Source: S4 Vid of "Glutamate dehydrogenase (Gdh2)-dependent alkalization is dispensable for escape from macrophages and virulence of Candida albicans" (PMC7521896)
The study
The authors inactivate GDH2, which encodes a mitochondrial enzyme that deaminates glutamate and releases ammonia, and compare mutant and wildtype fungus in culture, inside macrophages and in infected animals.

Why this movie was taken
It shows the mutant alone with macrophages; a companion movie shows wildtype alone. Primary bone marrow-derived macrophages from C57BL/6 mice were given gdh2-/- cells (strain CFG275) at 3 fungal cells per macrophage for about 30 min, then washed to remove fungal cells not taken up; some may remain outside. The fungus constitutively expresses RFP (red, printed as TaRFP); it marks the fungal cells. The macrophages carry no added marker and are seen by DIC (grey); the paper notes that they have green autofluorescence. Single panel, 37°C, one image about every 2 min; printed clock 0 to 367 min, counted from the start of filming. Scale bar 50 µm. The medium during filming is given as HBSS in one place and CO2-independent medium in another.

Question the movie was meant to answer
How do fungal cells lacking Gdh2 behave over time with macrophages that have engulfed them, and what happens to the macrophages?

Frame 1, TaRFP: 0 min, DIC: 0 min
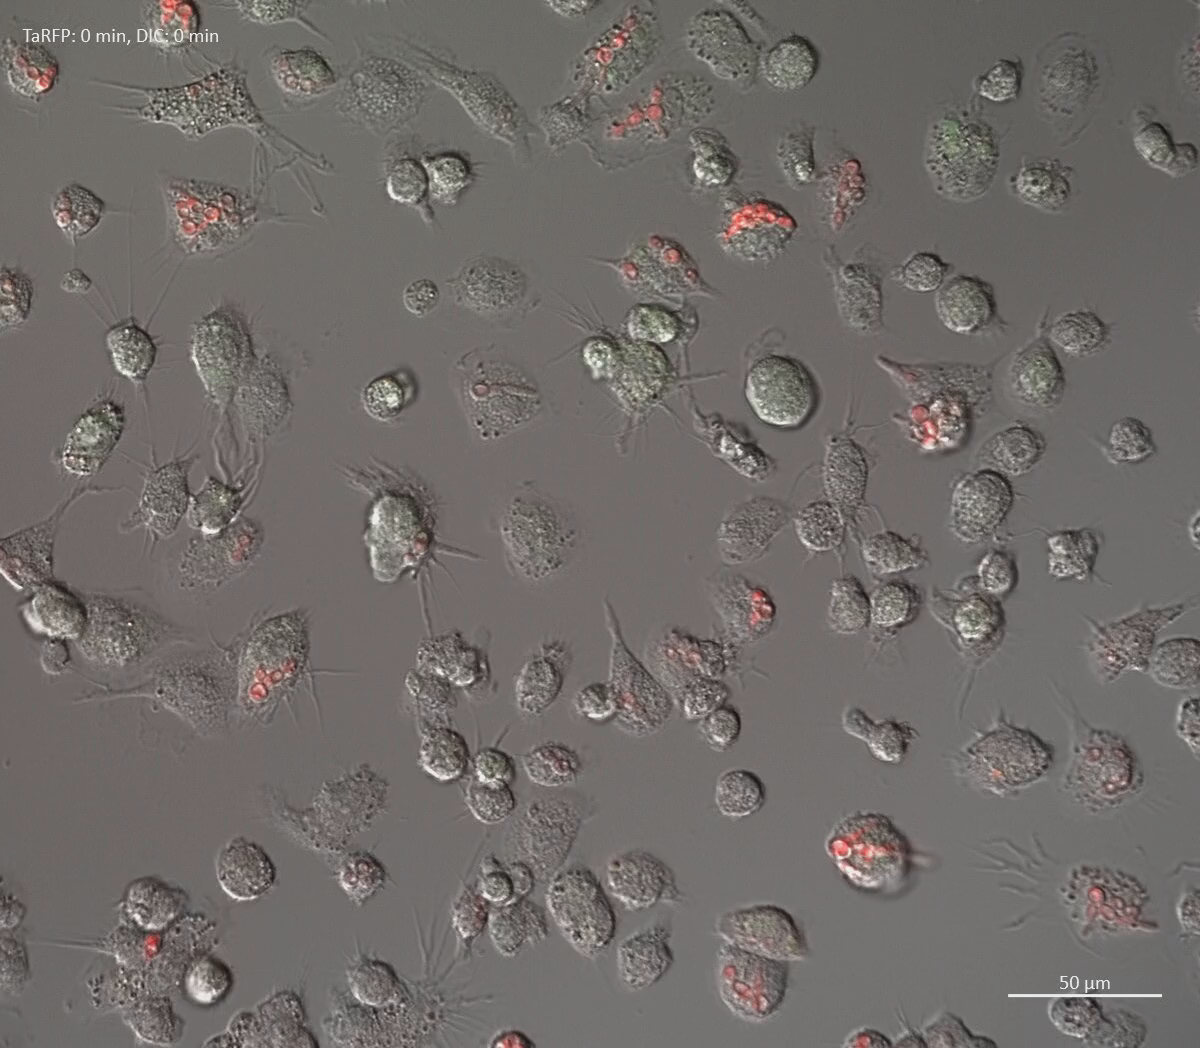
The macrophages have already engulfed the mutant yeast, and the contest inside their phagosomes is beginning. Macrophages generally recognise fungal wall sugars through receptors such as Dectin-1, wrap the yeast in membrane, then acidify that compartment and load it with hydrolases and oxidants. *C. albicans* commonly escapes by switching from budding yeast to hyphae, which stretch and can pierce the host cell. Inside the phagosome it probably draws on amino acids for carbon, and Gdh2 would release ammonia from glutamate, which could neutralise the acid and favour the switch. The movie probes whether fungi without that enzyme still form hyphae, survive and damage their hosts.

At the start, most TaRFP-marked fungi are round or oval yeast-like cells within macrophage outlines, often several per host and in one macrophage packed along one side. Uptake is uneven, as many macrophages hold no obvious fungus. A few fungi already look elongated: one macrophage holds a round cell with a thin straight extension, and another has a TaRFP-positive process reaching its edge. These are probably early germ tubes, so filament initiation may not need Gdh2. Most macrophages look intact, some spread with fine processes and others rounded, though shape alone cannot establish viability.

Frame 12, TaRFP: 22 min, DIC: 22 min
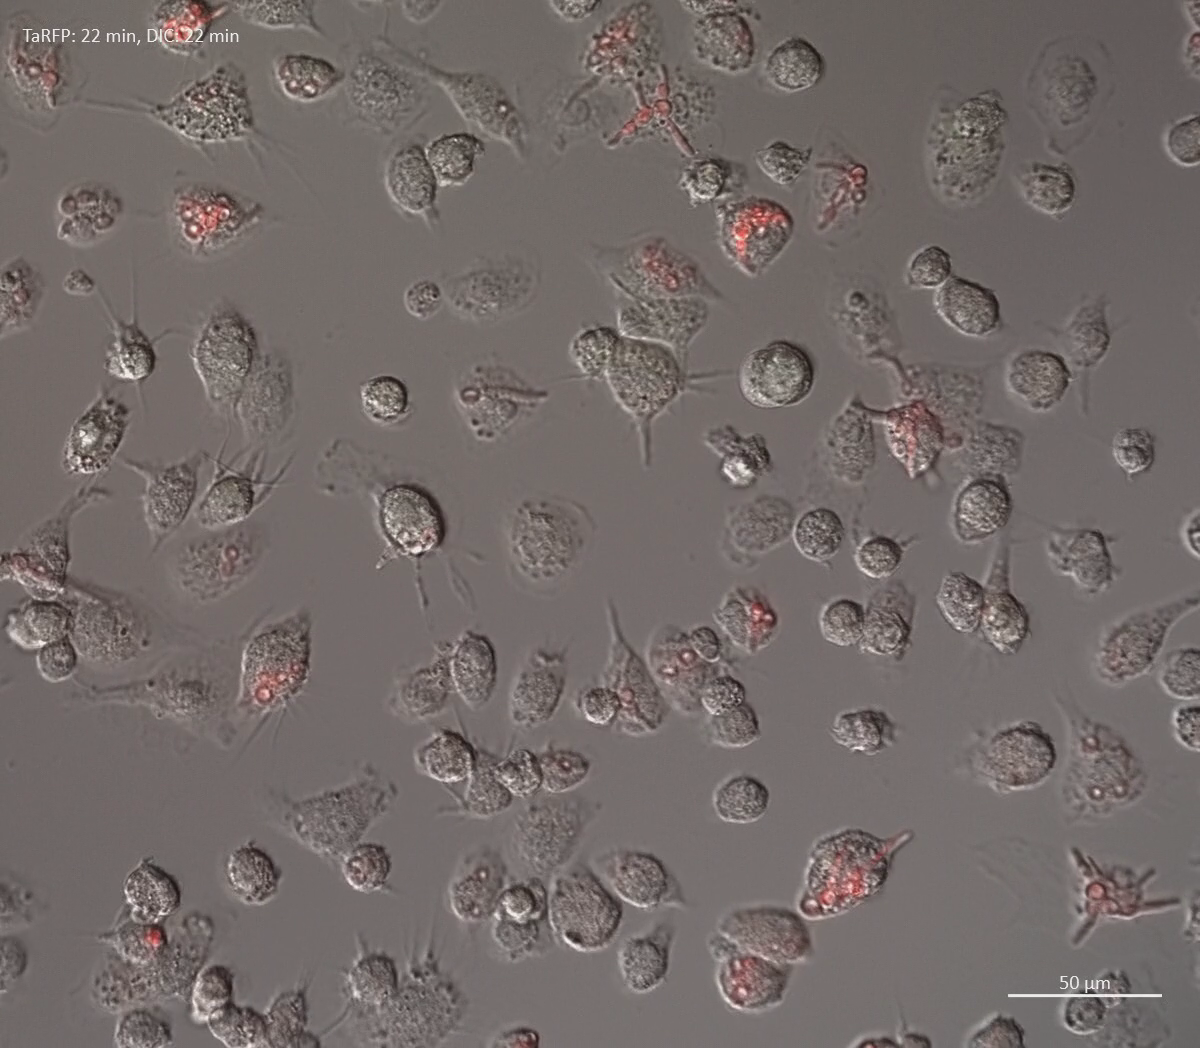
Some gdh2-/- cells are now clearly filamenting, supporting the earlier reading that Gdh2 is not needed to start germ tubes. In one macrophage the TaRFP-marked fungi have gone from round cells with a short process to several stiff, radiating filaments, and little host body remains visible between them. Two other hosts hold crossed or forked filaments, and a rounded macrophage is drawn out to a point around its growing filament. The growth is gradual across the 22 minutes, as expected if vesicle delivery to each tip adds wall there. Whether these filaments stretch or pierce the host membrane cannot be told here.

The response is uneven: many neighbouring fungi are still round, perhaps because they differ in phagosome conditions or time since uptake. Most macrophages remain active, spreading, rounding and shifting their protrusions. TaRFP has dimmed in some round fungi, but focus or bleaching could explain this, so it does not show killing.

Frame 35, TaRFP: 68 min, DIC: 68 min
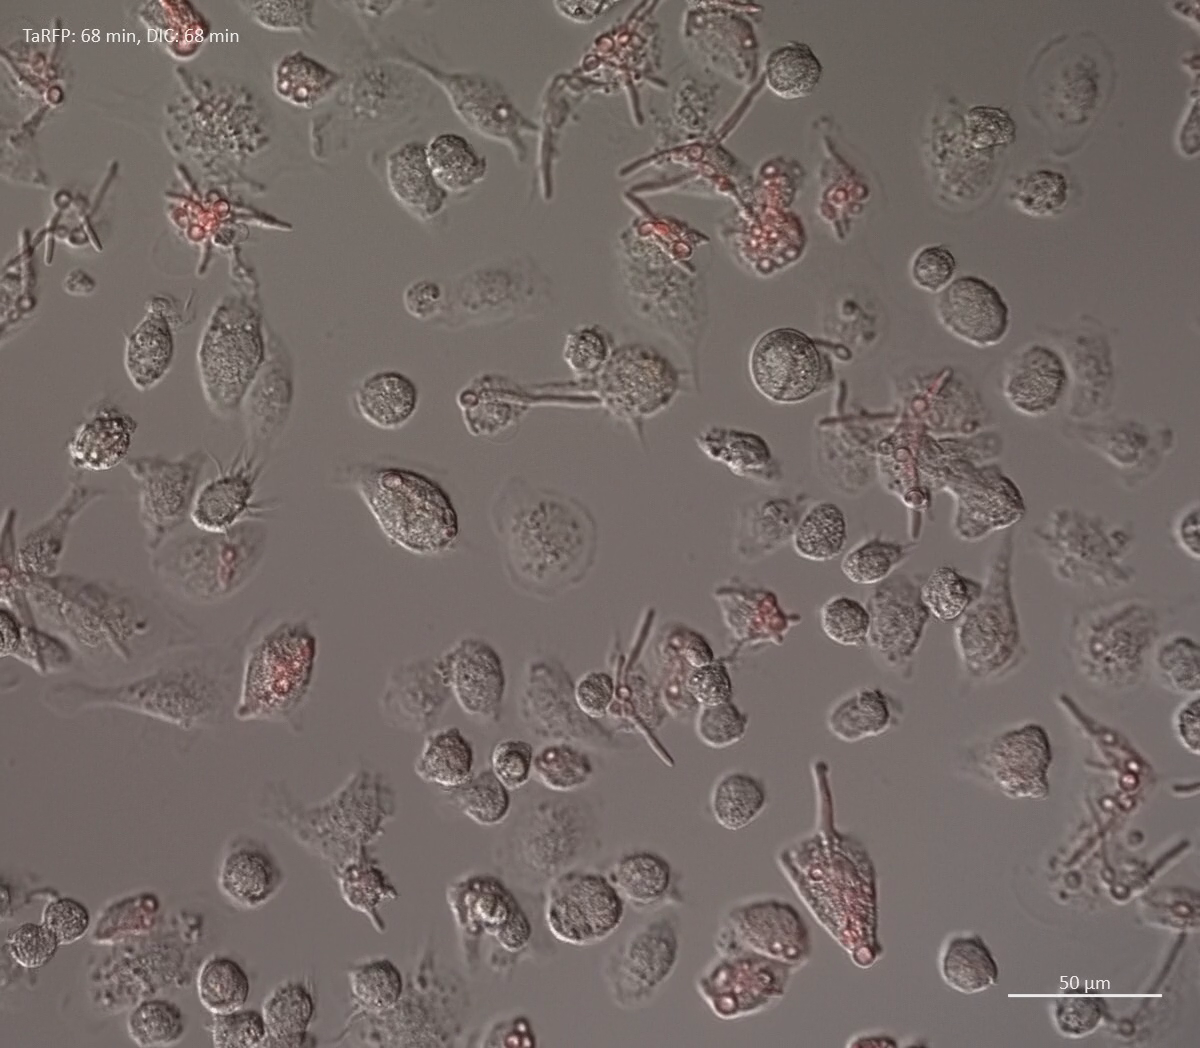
Hyphae of the gdh2-/- fungi now grow in many hosts, so loss of Gdh2 does not prevent sustained filament growth here, and some hosts appear to be lysing. One packed macrophage puts out a thin, nearly transparent bubble, about 15 µm wide, at about 44–50 min, and its cytoplasm clears around radiating filaments. A second host, crossed by one long filament, balloons the same way at about 56 min. This sudden ballooning fits lytic death; *C. albicans* is known to trigger pyroptosis in macrophages (PMC4072798), but no death marker tests that here.

Neighbours react: by 24–26 min one macrophage has seized filaments of the earliest-filamenting host. Elsewhere a filament that ended just beyond its host's edge now projects about 20 µm, drawing the host into a wedge. Another advances 0.3–0.4 µm per minute until its tip reaches a macrophage. DIC cannot show whether host membrane still sheathes them. Faintly TaRFP-positive fungi keep elongating, so dimming does not mean death.

Some hosts still hold round fungi. In other work hyphae start in still-acidic phagosomes (PMC6134096) and need proline catabolism upstream of Gdh2 (PMC6386415), so Gdh2-derived ammonia is probably not the trigger.

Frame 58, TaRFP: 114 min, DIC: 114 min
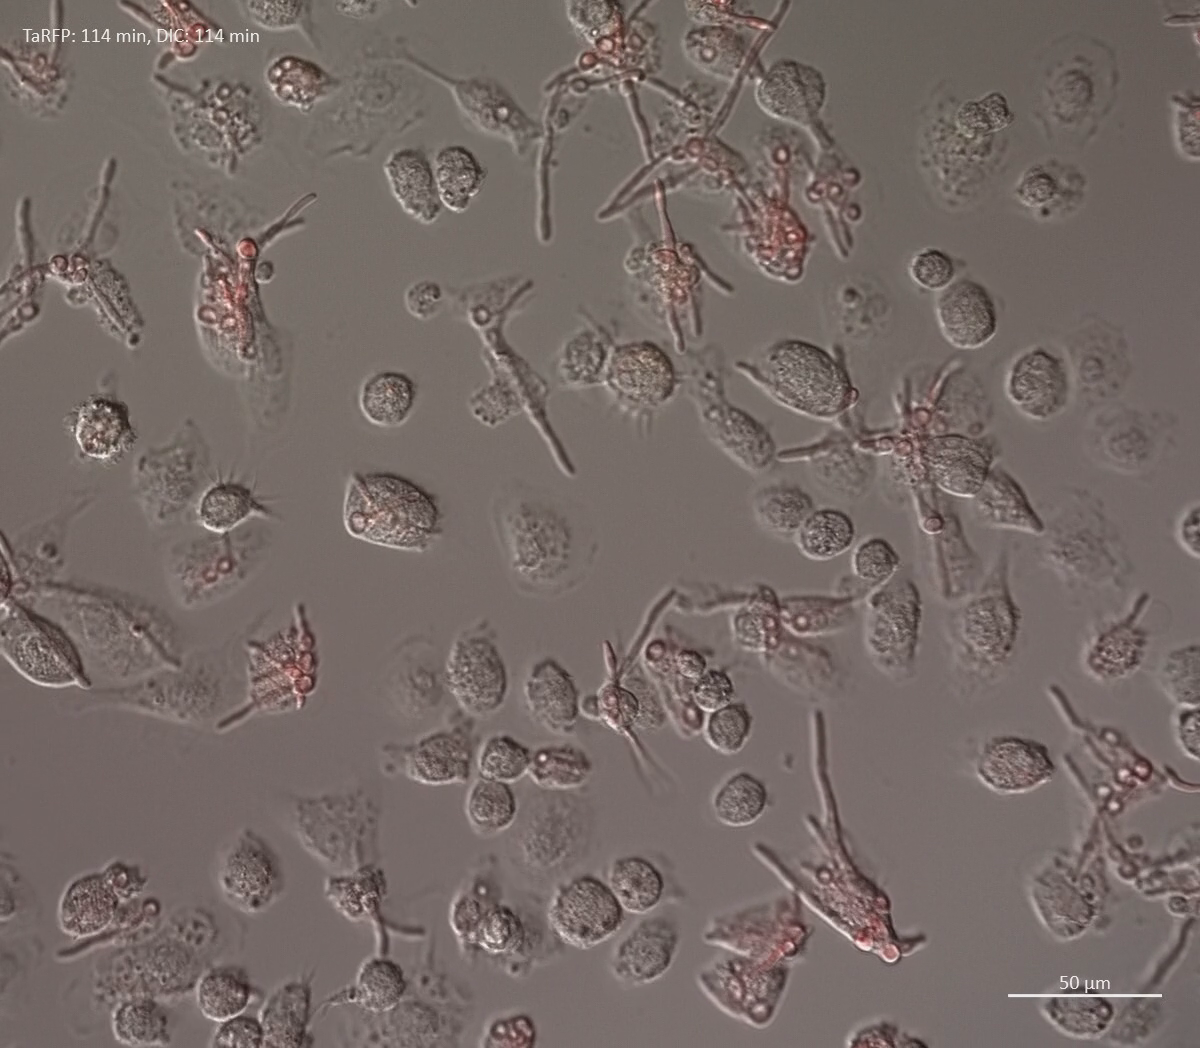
Two contests now run together: gdh2-/- hyphae are outgrowing their hosts while other macrophages try to contain them. A packed macrophage pushes one filament from a corner by about 92 min; between 98 and 102 min its granular body abruptly clears, what looks like its nucleus and internal filaments become visible, and more filaments then project. This resembles lysis, though unproven, and shows that group was delayed rather than arrested. In another host, internal filaments bend the outline into corners. The wedge-shaped host thins as its long hypha extends about 16 µm, near the earlier 0.3–0.4 µm per minute.

Beside the radiating cluster whose host had ballooned, a macrophage that was reaching out at 68 min is attached by 72 min; the fungal bodies then spread along it and their filaments swing from sideways to upward. The fungus whose host ballooned at 56 min is recaptured too: a neighbour reaches it by about 92 min and by 114 min has hauled it, filament and all, about 25 µm out of the granular remains. Growth is far too slow for that, so actin-driven pulling is probable. Capture has not visibly stopped growth. A few hosts still hold round fungi.

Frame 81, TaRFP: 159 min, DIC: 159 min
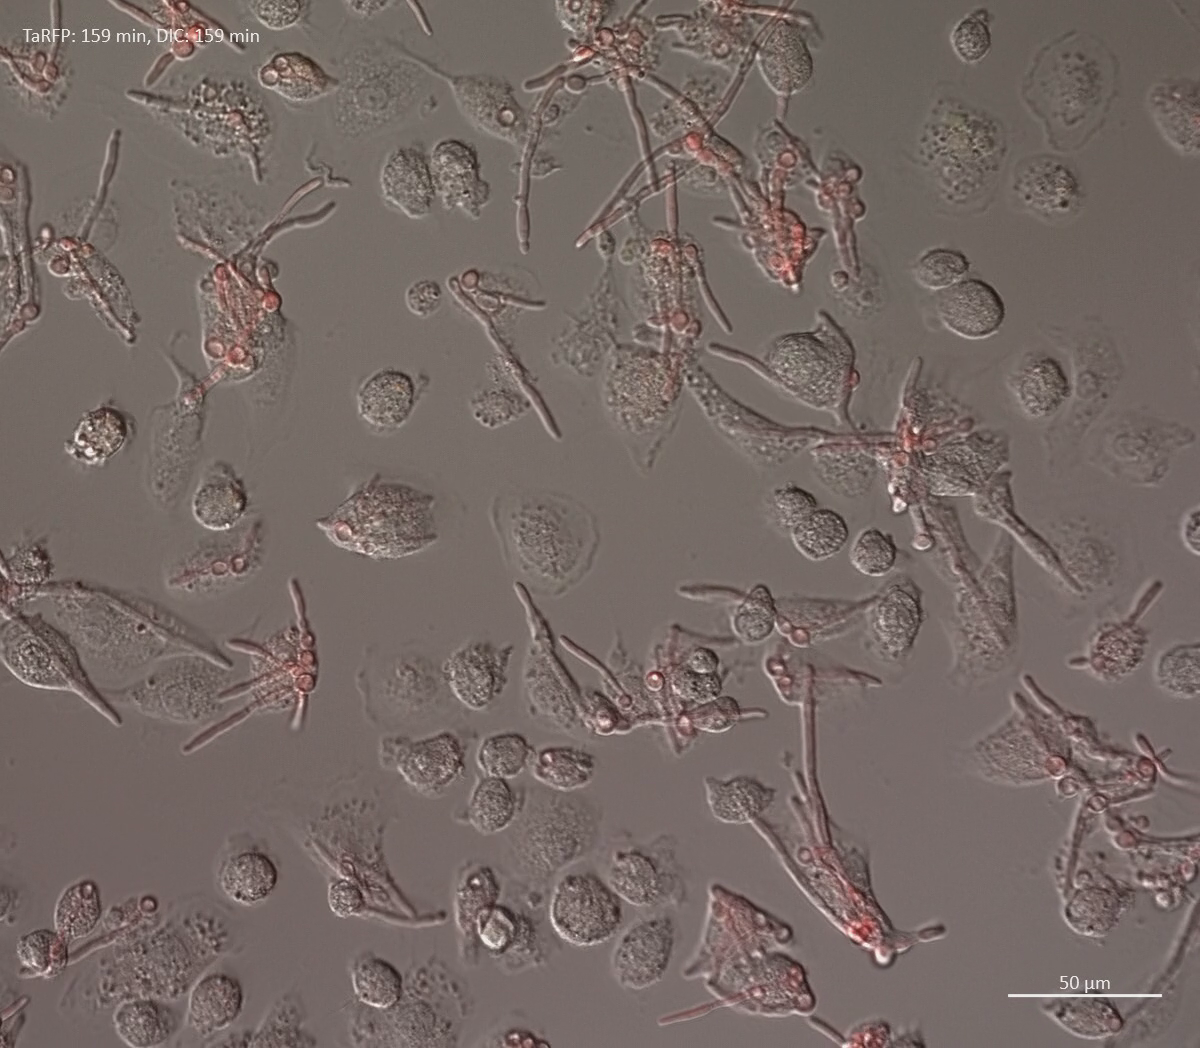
The gdh2-/- hyphae keep extending out of their hosts, and neighbouring macrophages respond by latching onto them. The wedge-shaped host's long hypha adds about 16 µm more, holding near 0.35 µm per minute, so tip growth has not visibly slowed; its tip reaches another fungus-laden macrophage by about 143 min. A second hypha from the same host meets a rounded macrophage around 135 min, and that macrophage stays attached and becomes pointed.

Contact can come well before the response. A hypha from one group grows to the edge of a round macrophage by about 120 min; the macrophage stays round until about 140 min, then surges over the group by 145 min. An oval macrophage met by another tip near 133 min is later drawn into a spindle, and the tip emerges beyond it by 159 min. Wall sugars probably trigger this actin-driven spreading, possibly frustrated phagocytosis, because the filaments outspan a single host.

Hosts differ in how well they hold together. The angular, packed macrophage sharpens into several points yet keeps its body. The macrophage that hauled the forked fungus from its first host pulls it about 10 µm further by about 138 min, then thins until the long hypha lies nearly bare. This could be lysis or retraction; DIC cannot decide. The first host's granular remains stay in place.

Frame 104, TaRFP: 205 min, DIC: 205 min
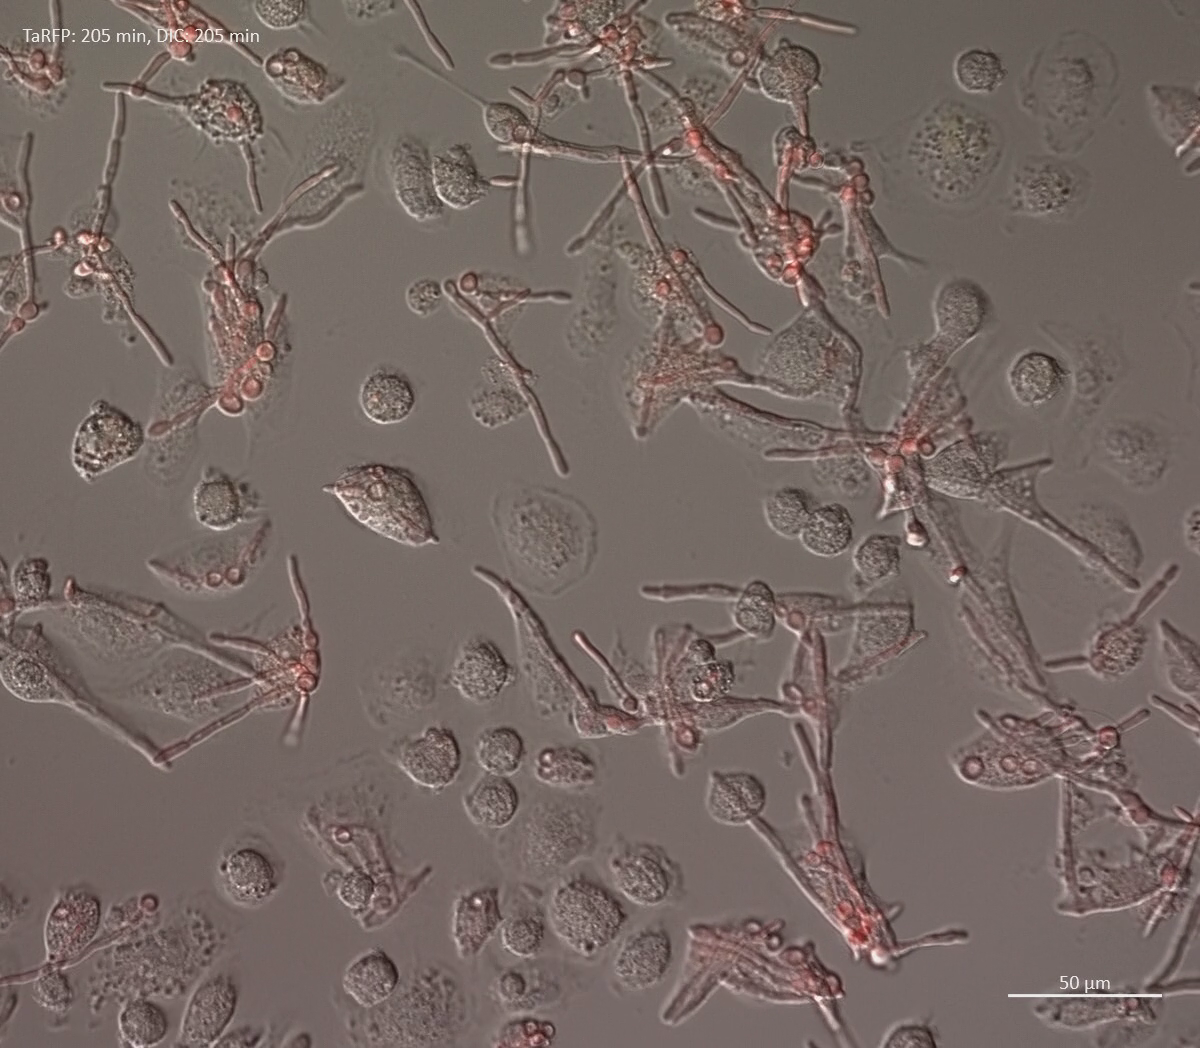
The gdh2-/- hyphae are now linking macrophages into a shared network, because they keep growing and passing macrophages keep seizing them. Several exposed filaments add about 11–14 µm in 46 minutes, roughly 0.25–0.3 µm per minute, a little slower than the earlier measured hypha. A macrophage near one radiating group brushes a tip at about 173 min, rounds up, then touches the filaments again by about 195–197 min and stretches into a stalk. The round macrophage that had surged over a fungal group now has TaRFP-marked filaments fanning inside it and turns angular as their tips push out its corners.

The rounded macrophage gripping the wedge-shaped host's second hypha stays attached, and that hypha shows no clear exposed extension. Its tip may have stalled, or it may be folding inside the cell.

The granular remains beside the forked hypha stay nearly motionless while the hypha lengthens about 12 µm, as expected if its first host died. Organelles staying inside a dead body would fit pyroptosis, as in other work (PMC10611922), though nothing here proves that route. One oval macrophage still holds rounded fungi without visible hyphae, so containment or delay persists in places.

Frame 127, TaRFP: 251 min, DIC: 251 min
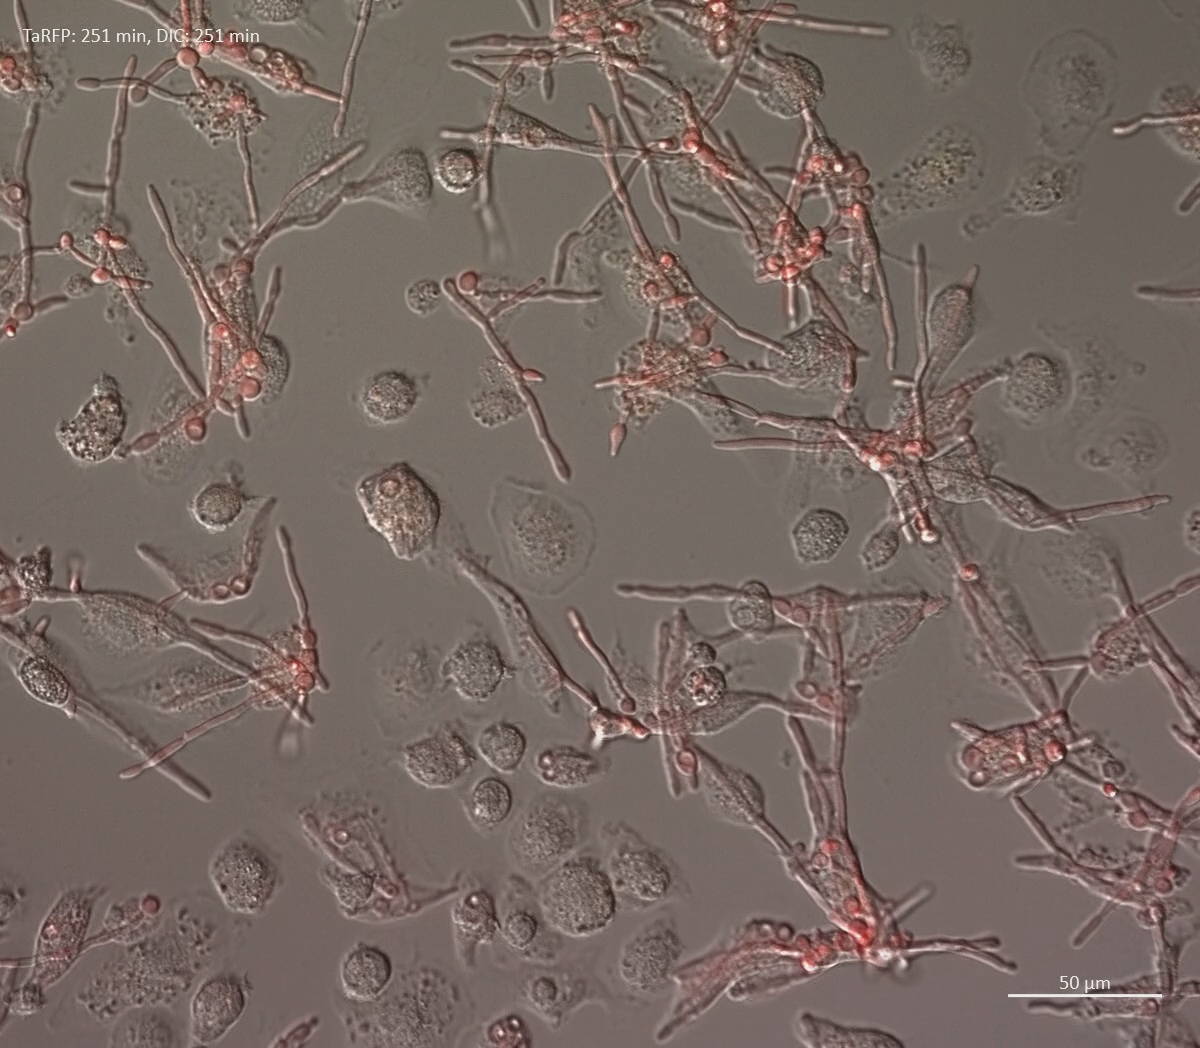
The gdh2-/- hyphae are now growing through the macrophages that hold them, and the hosts mostly stretch instead of bursting. The rounded macrophage on the wedge-shaped host's second hypha becomes a spindle drawn out at both ends, so the hypha I suspected had stalled was probably growing hidden inside it. The stalked macrophage also lengthens, and a hyphal tip protrudes from its far end. A host stretched into a polygon is reshaped as new tips push out at about 219–227 min, yet still spans them with a smooth edge at 235–251 min.

An oval host that held only rounded fungi at 205 min latches onto a neighbouring hypha by about 211 min, and a TaRFP-marked filament projects about 10 µm from its far side by 241 min. This is either a late germ tube or the neighbour's hypha passing through. Exposed tips still advance at roughly 0.35–0.4 µm per minute; the forked hypha's long arm has nearly stopped but sends out a side bud.

Other macrophages still respond. One touches the radiating cluster by about 235 min and stretches into a stalk, and a pointed, fungus-filled host retracts its points by about 243 min without collapsing. A long hypha gripped by another macrophage swings about 30° between 237 and 251 min, more than growth would explain.

